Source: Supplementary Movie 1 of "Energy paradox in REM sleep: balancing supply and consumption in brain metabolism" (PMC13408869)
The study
The authues image the cortex of living, head-fixed mice through the intact, resin-coated skull during natural sleep and waking, and compare blood volume and metabolite signals with brain electrical activity.

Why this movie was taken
It introduces "shadow imaging" of brain blood volume, with no drug treatment mentioned. Left, dYFP: directly excited YFP fluorescence from brain cells, whole cortical view; hemoglobin absorbs the light, so vessels look dark, and more local blood means less fluorescence. Right, ΔF/F: the same view as change relative to baseline; no colour scale is printed for it. Bottom: ECoG (cortical electrical) spectrogram with its own colour bar, 0–20 Hz axis, raw ECoG and neck-muscle EMG; a red line marks the current time. Labels give the scored state (NREM, REM, WAKE). Time bar 100 s; by that bar the recording lasts roughly 20 min. Frame interval, spatial scale and mouse line are not stated for this movie (probably Thy1-ATeam, a neuronal sensor containing YFP).

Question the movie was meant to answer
Does cortical fluorescence, and so blood volume, change over time and between sleep-wake states, and where?

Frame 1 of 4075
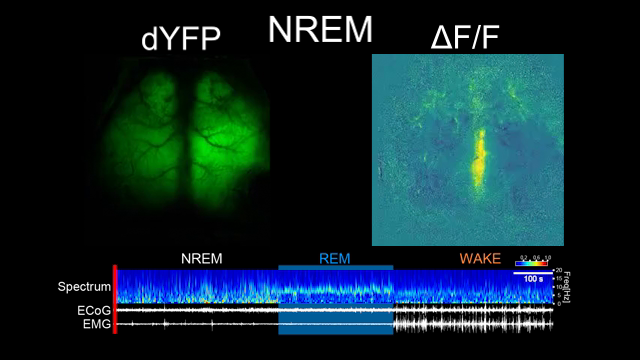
The dorsal cortex of a sleeping mouse is in NREM, with its blood supply imaged as a shadow over glowing brain cells, probably neurons carrying a YFP-containing sensor. Hemoglobin absorbs light, so branching pial vessels and the midline, where the superior sagittal sinus drains both hemispheres, stand out dark in dYFP. Arterioles dilate or constrict under control of local neurons, astrocytes and brainstem neuromodulators; when vessels fill, more light is absorbed and fluorescence falls. The experiment asks how that volume follows brain state, and where.

The recording opens with the mouse already in NREM, so sleep onset is not shown. The trace ahead shows slow, low-frequency cortical power with mostly quiet muscle, then roughly five minutes of REM with a steady theta band (about 7–8 Hz) and flat EMG, then waking with strong muscle bursts.

Blood volume already appears uneven. Assuming brighter ΔF/F means more fluorescence, the posterior midline is above baseline, suggesting less blood in or over the sinus, while broad lateral areas of both hemispheres sit slightly below, suggesting modestly fuller vessels. The sinus is so dim that small changes there inflate ΔF/F, and one frame cannot separate a vascular fluctuation from slight movement.

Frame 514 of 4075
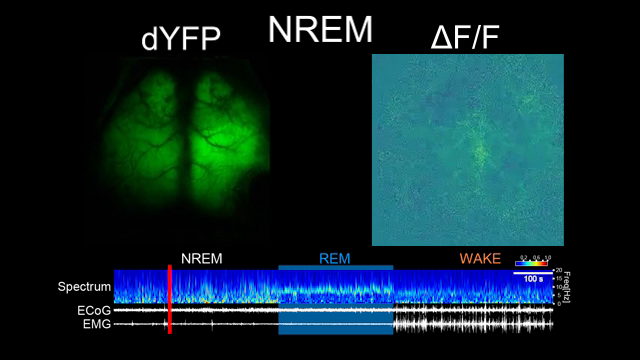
The sleeping cortex keeps its blood volume swinging around baseline during about 140 s of uninterrupted NREM, with no lasting shift in the tissue. Along the posterior midline, ΔF/F loses most of its early elevation within the first 50 s and is only faintly raised now, suggesting that blood refills in or over the sinus.

Frontal cortex swings most, on both sides together. It fills at about 27–38 s, empties modestly near 94 s and fills again near 112 s. Within about 10 s more, ΔF/F jumps above baseline in both frontal areas, suggesting an abrupt loss of blood, and it settles by about 133 s. This symmetry suggests a shared drive to arterioles. In other sleeping mice, arterioles oscillate slowly through NREM (PMC9941497) and noradrenaline rises and falls over tens of seconds (PMC9099715); either could act here, but neither is measured.

The frontal jump begins within a few seconds of a brief EMG twitch. A micro-arousal could explain both, since arterioles constrict during micro-arousals in other mice (PMC9941497). Streaks at the skull edge appear with the jump, so slight movement or overlying vessels may add to it. The state stays NREM, so these fluctuations are the background against which REM must be judged.

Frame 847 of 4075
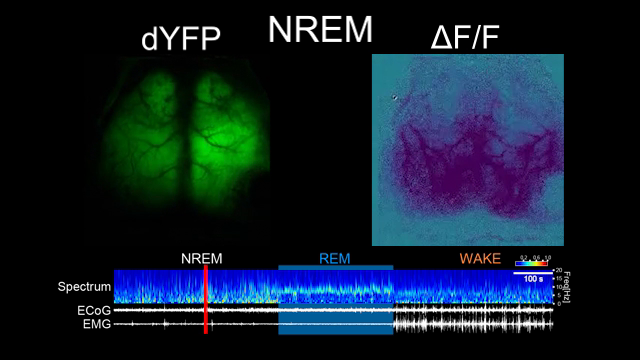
The sleeping cortex now fills with blood in increasingly large, regional surges, though the scored state stays NREM throughout these roughly 90 s. Lateral cortex on both sides first holds slightly less blood. About 45 s in, posterior-medial cortex fills, with ΔF/F dropping most along a mirror-image pair of surface vessels, and is back at baseline within about 4 s. Some 6 s later a second surge fills a band across mid-cortex and its lateral vessels on both sides, again for only a few seconds. Frontal cortex then loses a little blood while the midline darkens. In the last 2 to 4 s a much stronger drop covers most of the posterior two-thirds of both hemispheres, with the frontal poles largely spared.

The drop follows branching vessels and surrounding tissue, so hemoglobin absorption explains it better than dimming of the sensor or movement. Arterioles probably dilate together, perhaps as noradrenaline tone dips or local activity rises; neither is measured. The next EMG twitch lies about 17 s ahead, so it did not trigger this surge. Strong volume changes therefore do not require REM or waking; whether this one lasts is not yet clear.

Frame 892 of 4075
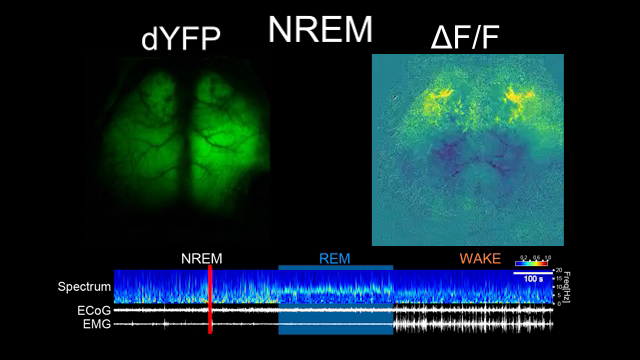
The large blood surge proves transient: within about 4 s most posterior cortex empties back toward baseline, leaving extra blood mainly in the midline and the large veins or arteries branching from it. The cortex then splits into opposing territories. Frontal cortex on both sides loses blood, ΔF/F rising first in patchy, branching foci and then spreading diffusely backward and laterally, while mid-cortical vessels refill briefly before fading by the end of these roughly 12 s. The midline clears before them.

Frontal vessels probably constrict under a shared signal. In other mouse studies, noradrenaline surges in NREM constrict cortical vessels and often accompany micro-arousals; that would fit, but is not measured. The EMG twitch lies at or a few seconds beyond the time cursor, so constriction probably began first, though both could follow one arousal drive. Streaks at the skull edge hint at slight movement, which may sharpen the foci but poorly explains the broad, bilateral spread.

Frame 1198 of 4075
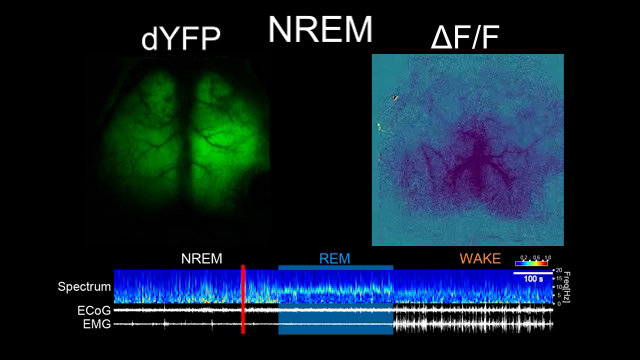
The sleeping cortex runs through repeated emptying and refilling in about 85 s, still in NREM. Frontal cortex regains most of its lost blood within about 2 s. By 28 s frontal and lateral territories of both hemispheres hold extra blood; they empty by about 38 s, fill again at 42 s and empty once more by 48 s. Such swings roughly 14 s apart fit slow vasomotion, which large arterioles show in NREM in other mice (PMC9941497), better than one lasting rebound after the EMG twitch. Posterior cortex then loses blood while two mirror-image lateral patches stay full.

Most cortex is near baseline before a second large posterior surge develops within the last 4 s, roughly 95 s after the first. ΔF/F falls most in the midline and the large vessels converging on it, probably veins draining to the sinus, so venous filling likely contributes, although dim vessels exaggerate fractional change. The midline had stayed low through most of this interval, nearly recovering once as posterior cortex emptied.

EMG is quiet after the early twitch and REM is scored only about 85 s later, so this surge needs neither overt movement nor scored REM.

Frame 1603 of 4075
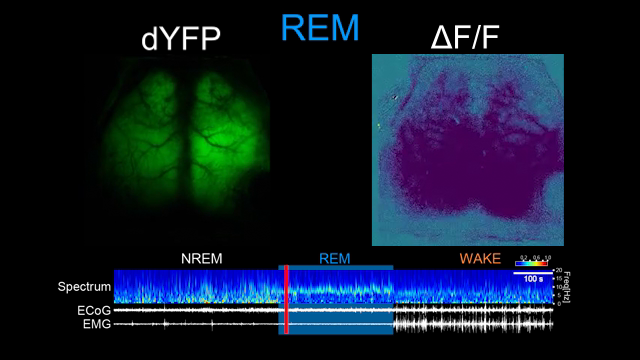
Scored REM has begun, and within about 20 s most of the cortex fills with blood, far more than in either NREM surge. ΔF/F falls across nearly all of the posterior two-thirds of both hemispheres and then into frontal cortex, sparing patches near the frontal midline. The drop is so uniform that the display is probably saturated, hiding its true depth.

The filling starts before REM is scored. The second NREM surge clears within about 4 s, and frontal cortex repeats its brief bilateral loss of blood. From about 50 s before the REM label, mid- and lateral cortex, the midline and its converging vessels then fill and stay full instead of rebounding. Posterior-medial cortex joins as REM is scored. In other mice, arterial dilation likewise begins in the intermediate sleep that leads from NREM to REM (PMC9941497), so this is probably the transition itself, with theta strengthening late in NREM.

EMG is flat, so movement is not driving it. In other work, locus coeruleus neurons fall nearly silent in REM and noradrenaline drops to its lowest level (PMC9099715); lost noradrenergic constriction, cholinergic input or local activity could relax arterioles. YFP quenching by acidification might contribute, but is not separated here.

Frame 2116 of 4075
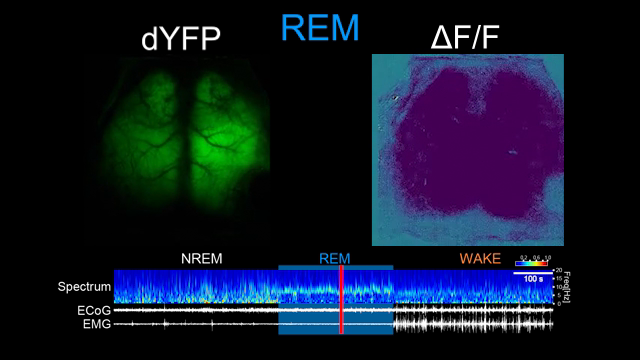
The cortex holds its REM blood surge instead of emptying within seconds as it did in the NREM surges. Frontal cortex on both sides, only partly filled before, joins within about 10 s, so the filling spreads forward from posterior cortex. By about 40 s nearly the whole dorsal cortex is involved, and ΔF/F stays strongly lowered for the rest of these roughly 140 s. The anterior midline changes least, perhaps because so little fluorescence escapes there that extra hemoglobin can hardly lower it.

Theta persists and EMG stays flat, so a sustained REM-linked drive probably keeps arterioles relaxed across regions, whether through low noradrenaline, cholinergic input or local activity. Displayed dYFP is about 13–16% below its NREM level frontally and 16–22% below in mid- and posterior cortex, with its vessels in place, arguing against a focus shift, though slow sensor acidification could add to the loss.

Because ΔF/F is at its display floor, swings within REM are hidden there, but dYFP shows them: the posterior signal reaches its low about 110–125 s in, then recovers by about 3 percentage points, and mid-cortex by about 4. The faint lateral mottling now is therefore a real, slight easing of the filling.

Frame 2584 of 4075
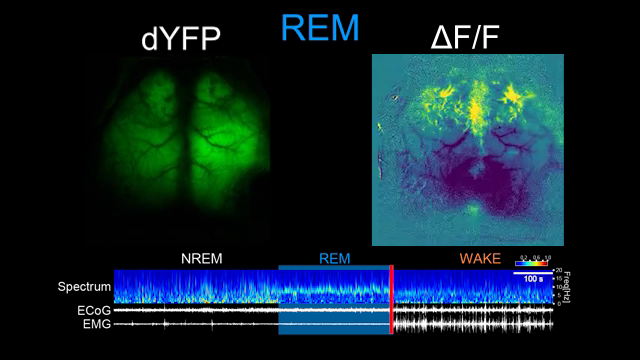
The cortex keeps its vessels full through nearly all of REM, then expels that blood abruptly as the episode ends. ΔF/F stays strongly lowered for about 125 s, with only slight waves, including a brief partial easing of frontal cortex about 90 s in. Within the last 4 s, small foci in both frontal areas brighten first, then frontal cortex and the anterior midline swing past baseline, mid-lateral tissue returns close to it, and posterior-medial cortex stays full. Branching mid-cortical vessels remain darker than their surroundings, probably because large veins clear after the tissue that feeds them.

REM is still labelled and the first strong EMG bursts lie a few seconds beyond the first frontal change, so constriction probably begins before overt movement. In other mice, arteries and arterioles constrict upon awakening from REM (PMC9941497); renewed noradrenaline could do this, but is unmeasured here. Such rapid, regional recovery argues against bleaching or slow acidification as the main REM signal. Slight movement may sharpen the patchy frontal foci, but poorly explains the front-to-back difference.

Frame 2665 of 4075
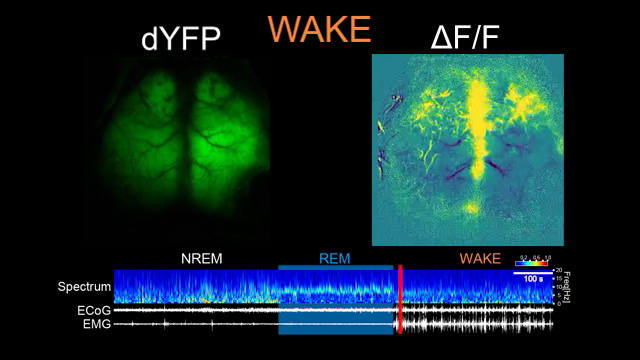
The waking cortex clears its REM blood surge in two steps. As WAKE is scored and EMG bursts begin, mid-cortical and lateral tissue briefly fills again, ΔF/F falling across the posterior two-thirds while frontal cortex and the anterior midline stay high. Over about 8 s more, most of that blood goes, and for the rest of these roughly 22 s the tissue stays near or slightly below baseline. The end of REM therefore showed only a first, incomplete emptying. A venous or blood-pressure surge with the first muscle contractions might explain the refilling, but neither is measured.

The posterior midline, full throughout REM, swings above baseline within seconds, falls back and rises again. In other mice, large veins draining to the sagittal sinus and meningeal vessels lose blood at the onset of locomotion (PMC11931294), so first movements could empty the sinus region here. Thin lateral branches also rise above baseline, while thicker vessels converging on the midline stay low and slowly fade. The thin ones are probably arterioles constricting, the thick ones veins draining later. Slight movement may sharpen these lines and make midline brightness fluctuate, but poorly explains sustained clearing across tissue.

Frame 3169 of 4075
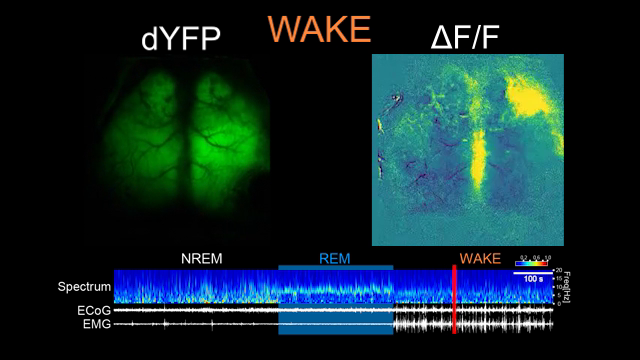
The waking cortex does not settle at one blood volume over about 140 s, but never returns to the REM-like filling. Mid- and posterior cortex stays mostly slightly below baseline on both sides together, so its vessels hold modest extra blood. The thick vessels converging on the midline keep a trace of extra blood that slowly fades, while the thin lateral branches brighten and fade repeatedly on one side.

The frontal areas flicker instead. Their ΔF/F rises and falls every few seconds, is strongest on both sides about 95 s in, and repeatedly switches sides: one area is high while the other drops to or below baseline, then the pattern reverses. The two sides moved almost in step in NREM but do so much less now. Such fast, lateralised switching is difficult for arteriole tone alone.

EMG bursts recur throughout. In other mice, locomotion raises blood volume in limb somatosensory cortex but not in frontal cortex, where reflectance rises slightly (PMC6893036), so the average front-to-back difference could be a real regional response. The flicker on top of it more likely involves tilt of the brain, pressure changes or overlying vessels. The posterior midline also remains high, though its low fluorescence exaggerates change.

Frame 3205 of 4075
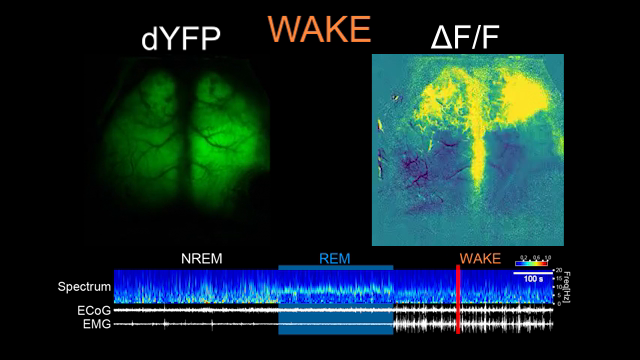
The frontal signal of the waking mouse keeps changing faster than arteriole tone alone readily explains. Within about 5 s, the strongly raised frontal area returns near baseline while its partner on the other side rises; within about 2 s this reverses, then both fade. In the last 2 s, ΔF/F jumps across both frontal areas and the anterior midline. Taken literally, frontal cortex abruptly loses blood, but arteriolar constriction usually builds over seconds.

Sideways displacement of the brain is far too small to brighten such broad patches, but a slight tilt or change of focus during waking movement is not excluded. A pressure surge that squeezes blood from surface, dural or skull vessels could also act quickly; in other mice meningeal vessels lose blood at the start of locomotion (PMC11931294). The rise stops sharply at a transverse line, perhaps the coronal suture, which would fit overlying bone. Its faint spread beyond the cortex says less, because the same surround dimmed in REM without movement, as scattered light would.

Mid- and posterior cortex stays slightly to moderately below baseline on both sides. A posterior-lateral vessel cluster that was already dark on one side is darkest at the jump.

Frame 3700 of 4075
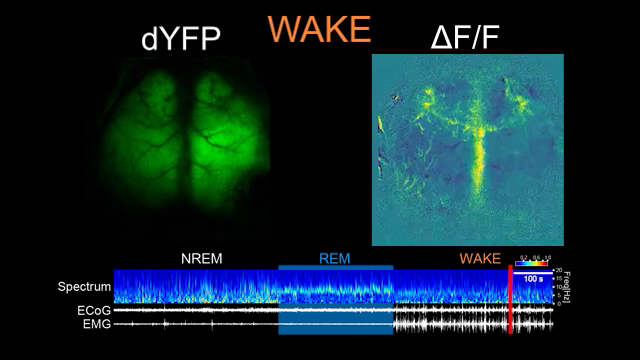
The waking frontal cortex changes in steps over about 135 s, holding little blood at first and ending near baseline, while the rest of the cortex keeps its modest filling. The last jump fades within about 4 s, but ΔF/F in the frontal areas stays raised and becomes more symmetric. It peaks strongly on both sides about 60 s in, as mirror-image mid-cortical patches darken. It then turns uneven, shrinks to small lateral foci by about 85–100 s, rebounds on both sides within another 10–20 s, and is nearly back to baseline now. Arterioles could relax and constrict on this slower course, probably as noradrenaline tone and movement fluctuate during recurrent EMG bursts; neither drive is separated here.

The frontal foci are repeatedly joined to the midline by an arched band, which strengthens the suspicion that dural or skull vessels near the coronal suture contribute.

The dark posterior-lateral cluster fades within about 4 s, so it was transient. Nearby thin branches brighten repeatedly, then fade, suggesting recurring constriction, although their one-sidedness leaves tilt possible. The posterior midline stays high, and REM-like filling does not return.

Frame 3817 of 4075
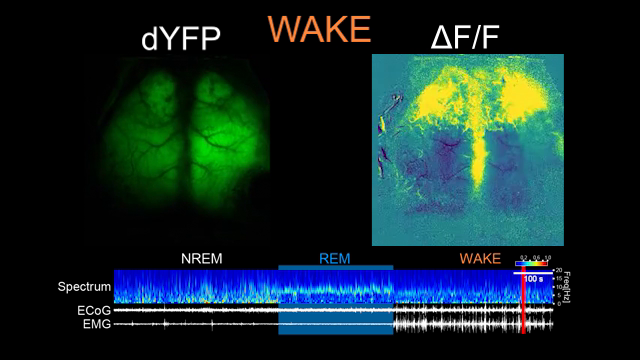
The waking cortex now fills in two brief surges, stronger than the modest filling seen so far in WAKE. Within about 11 s, posterior-medial tissue and its branching vessels darken in ΔF/F on both sides. They ease by about 14 s, darken much more strongly by 22 s, then clear gradually over about 10 s. At its peak the second surge lowers mid-cortical dYFP by about 9%, comparable to the first large NREM surge and roughly half the REM drop. Unlike in REM, the surges are short and spare frontal and far-lateral cortex. EMG bursts recur throughout, and strong ones fall within several seconds before the second surge, so movement-evoked dilation is plausible: in other mice, locomotion raises blood volume in limb somatosensory cortex (PMC6893036). The trace is too coarse to fix the exact delay.

The frontal signal again switches sides within about 5 s, then jumps on both sides by the end, with the same sharp transverse edge, supporting tilt, pressure or skull-vessel effects over arteriole tone alone. The thin lateral branches are bright on one side during the strongest surge, so simple constriction there now looks less certain.

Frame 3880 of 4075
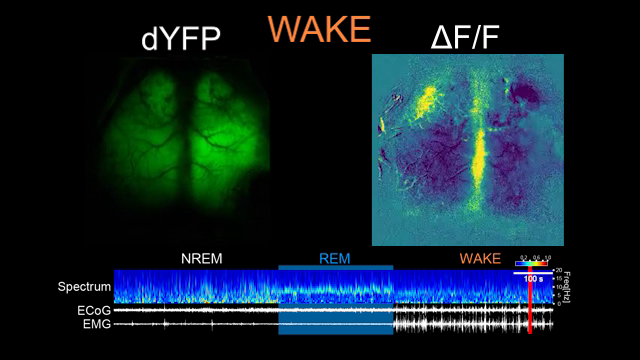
The waking cortex refills in a third surge, the broadest seen so far in WAKE though shallower than the second. For about 13 s of these roughly 17 s, mid- and posterior cortex holds only modest extra blood. One hemisphere then fills within 3 s, ΔF/F falling in tissue and along its branching vessels, and the other follows within another 2–3 s. Dilation recruited by recurrent movement is plausible. The staggered start could reflect lateralised activity, but brain tilt could produce it too, and the second side's filling makes a purely one-sided vascular drive less likely. Frontal cortex is still mostly spared, unlike in REM, and whether this surge lasts is unknown.

The frontal elevation fades first on one side. On the other it shrinks, links to the midline by an arched band, then flips from strongly high to strongly low within about 3 s, as a patch persists opposite. Such a local sign reversal again favours tilt or overlying dural and skull vessels over arteriole tone; sideways shifts of the brain are too small to explain it. The midline narrows but its posterior part stays high.

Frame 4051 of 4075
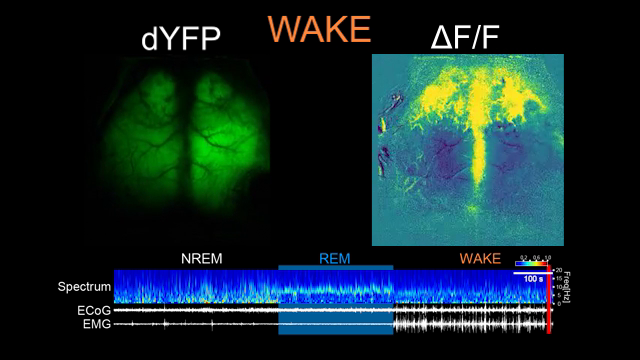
The waking cortex keeps filling and emptying in short bouts and still has not regained sustained, REM-like filling. The third surge eases within about 8 s. About 19 s in, one hemisphere darkens along tissue and branching vessels; by 21 s both are strongly filled, the deepest waking surge so far, lowering mid-cortical dYFP by nearly 10%. It eases by about 29 s. A further, mostly one-sided filling at about 38 s then fades to modest extra blood. Neither of the last two surges lines up clearly with a strong EMG burst, so movement is not shown to be the trigger; arousal could act without it. REM filling went nearly twice as deep and lasted minutes.

One frontal area reverses repeatedly: high within 4 s, near baseline, high again, strongly low at 21 s, high 2 s later and strongly low again at 38 s. At both lows the frontal poles dim too, so frontal cortex is not always spared, but such rapid, one-sided reversals favour tilt, pressure or skull vessels over arteriole tone. One-sided posterior darkening coincides with them, so part of that filling may share the same cause. In the last few seconds both frontal areas and the anterior midline jump together, with the same transverse edge.

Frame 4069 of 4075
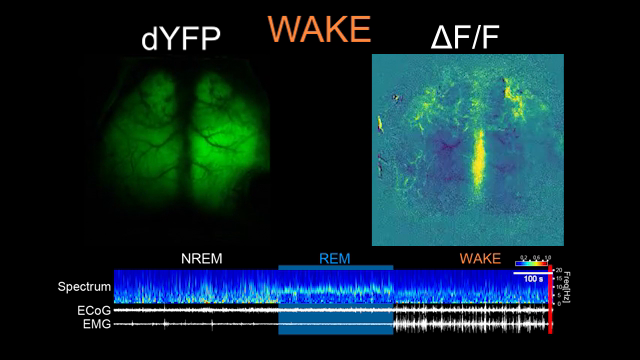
The waking cortex ends the movie with only modest extra blood, while the abrupt frontal signal collapses almost as fast as it arose. Within about 2.5 s, ΔF/F falls across both frontal areas and the anterior midline, and the spread beyond cortex and most skull-edge streaks fade with it. A brief tilt or pressure surge during movement, perhaps involving dural or skull vessels, explains this shared reversal better than arterioles, which usually relax over several seconds. One lateral frontal focus stays bright, and the posterior midline stays high.

Medial mid-cortex and its branching vessels remain slightly dark, easing only a little over these roughly 5 s. They do not refill as the frontal signal drops, so this modest filling is probably a slower vascular state rather than part of the frontal disturbance.

Across this single recording, posterior cortex fills transiently in NREM and WAKE, whereas filling that starts late in NREM deepens in REM, spreads nearly everywhere and lasts minutes. The frontal WAKE signal is the least secure measure of blood volume.

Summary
In this mouse's cortex, blood volume follows vessel diameter: hemoglobin absorbs light, so filling vessels lower YFP fluorescence. Times are estimated from the time bar. During most of NREM (0 to about 7 min), volume swings around baseline, with brief regional surges, the two largest posterior ones near 3.9 and 5.5 min, each clearing within seconds. From about 50 s before REM is scored, mid-cortex, midline and large vessels fill and stay full. At REM onset (about 6.9 min), filling deepens: most posterior cortex within about 20 s, frontal cortex by about 40 s. It lasts nearly five minutes, with slight waves, while theta persists and EMG is flat. Displayed dYFP falls by roughly 13–22%. Near REM's end (about 12 min), frontal cortex empties within about 4 s, a few seconds before strong EMG bursts; posterior tissue partly refills as WAKE is scored, then clears over about 8 s. Waking cortex holds modest extra blood, with late, short surges reaching about 10% in dYFP, like the first large NREM surge. Frontal ΔF/F in WAKE switches sides too abruptly to be purely vascular. Noradrenaline, acetylcholine and local neuronal activity probably set arteriole tone, but none is measured here.

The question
Partly answered. Fluorescence clearly changes over time and with state: filling is transient and regional through most of NREM (frames 708, 847, 1198), sustained from late NREM (1345–1500), nearly global in REM (1603, 2116), and modest with short posterior-medial surges in WAKE (3781, 3880, 3956). The loss at the REM–WAKE transition is also clear (2577–2619). Other work agrees: in sleeping mice, arterioles oscillate in NREM, start dilating in the intermediate state before REM, stay dilated through REM and constrict upon awakening (PMC9941497), and cortical blood volume rises in sleep (PMC7758068). Two other movies of this paper, showing one hemisphere, also fill before the REM label. Blood volume is the best reading because vessels and tissue darken together and recover quickly, but quenching of YFP by acid is not separated. ΔF/F has no printed scale and is at its floor over about nine-tenths of the cortex in REM, so its amplitudes are unknown; dYFP gives only approximate ones. Frontal and midline WAKE signals are confounded (3205, 4051): sideways shifts are too small to explain them, but tilt, pressure and dural or skull vessels are not excluded. One REM episode cannot establish generality.

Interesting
1. Filling becomes sustained about 50 s before scored REM, after two large surges about 95 s apart. Vascular tone may relax during the approach to REM, as noradrenaline declines and theta grows, before the state is scored. Confidence is high for the early filling, low for its cause. Test: align many REM onsets and failed transitions with noradrenaline sensor recordings.

2. REM filling runs from posterior to frontal cortex, and frontal cortex empties first, apparently before strong EMG bursts. The small NREM swings run the other way, frontal slightly ahead of mid-cortex, by less than 2 s. Regional arterioles may differ in sensitivity or neuromodulatory input. Confidence is moderate for the orders, low for the cause. Test: two-photon arteriole diameter in both regions, with locus coeruleus activated or silenced.

3. The posterior midline is dark with its converging vessels in late NREM and presumably full in REM (1198, 1395), but bright throughout WAKE (3700, 4069), even when adjacent tissue holds extra blood. In other mice, draining and meningeal veins lose blood when locomotion begins, perhaps making room for cortical filling (PMC11931294); the same could happen here. Confidence is low, because the midline is dim and movement-sensitive. Test: hemoglobin-insensitive reference imaging with venous pressure and motion tracking.

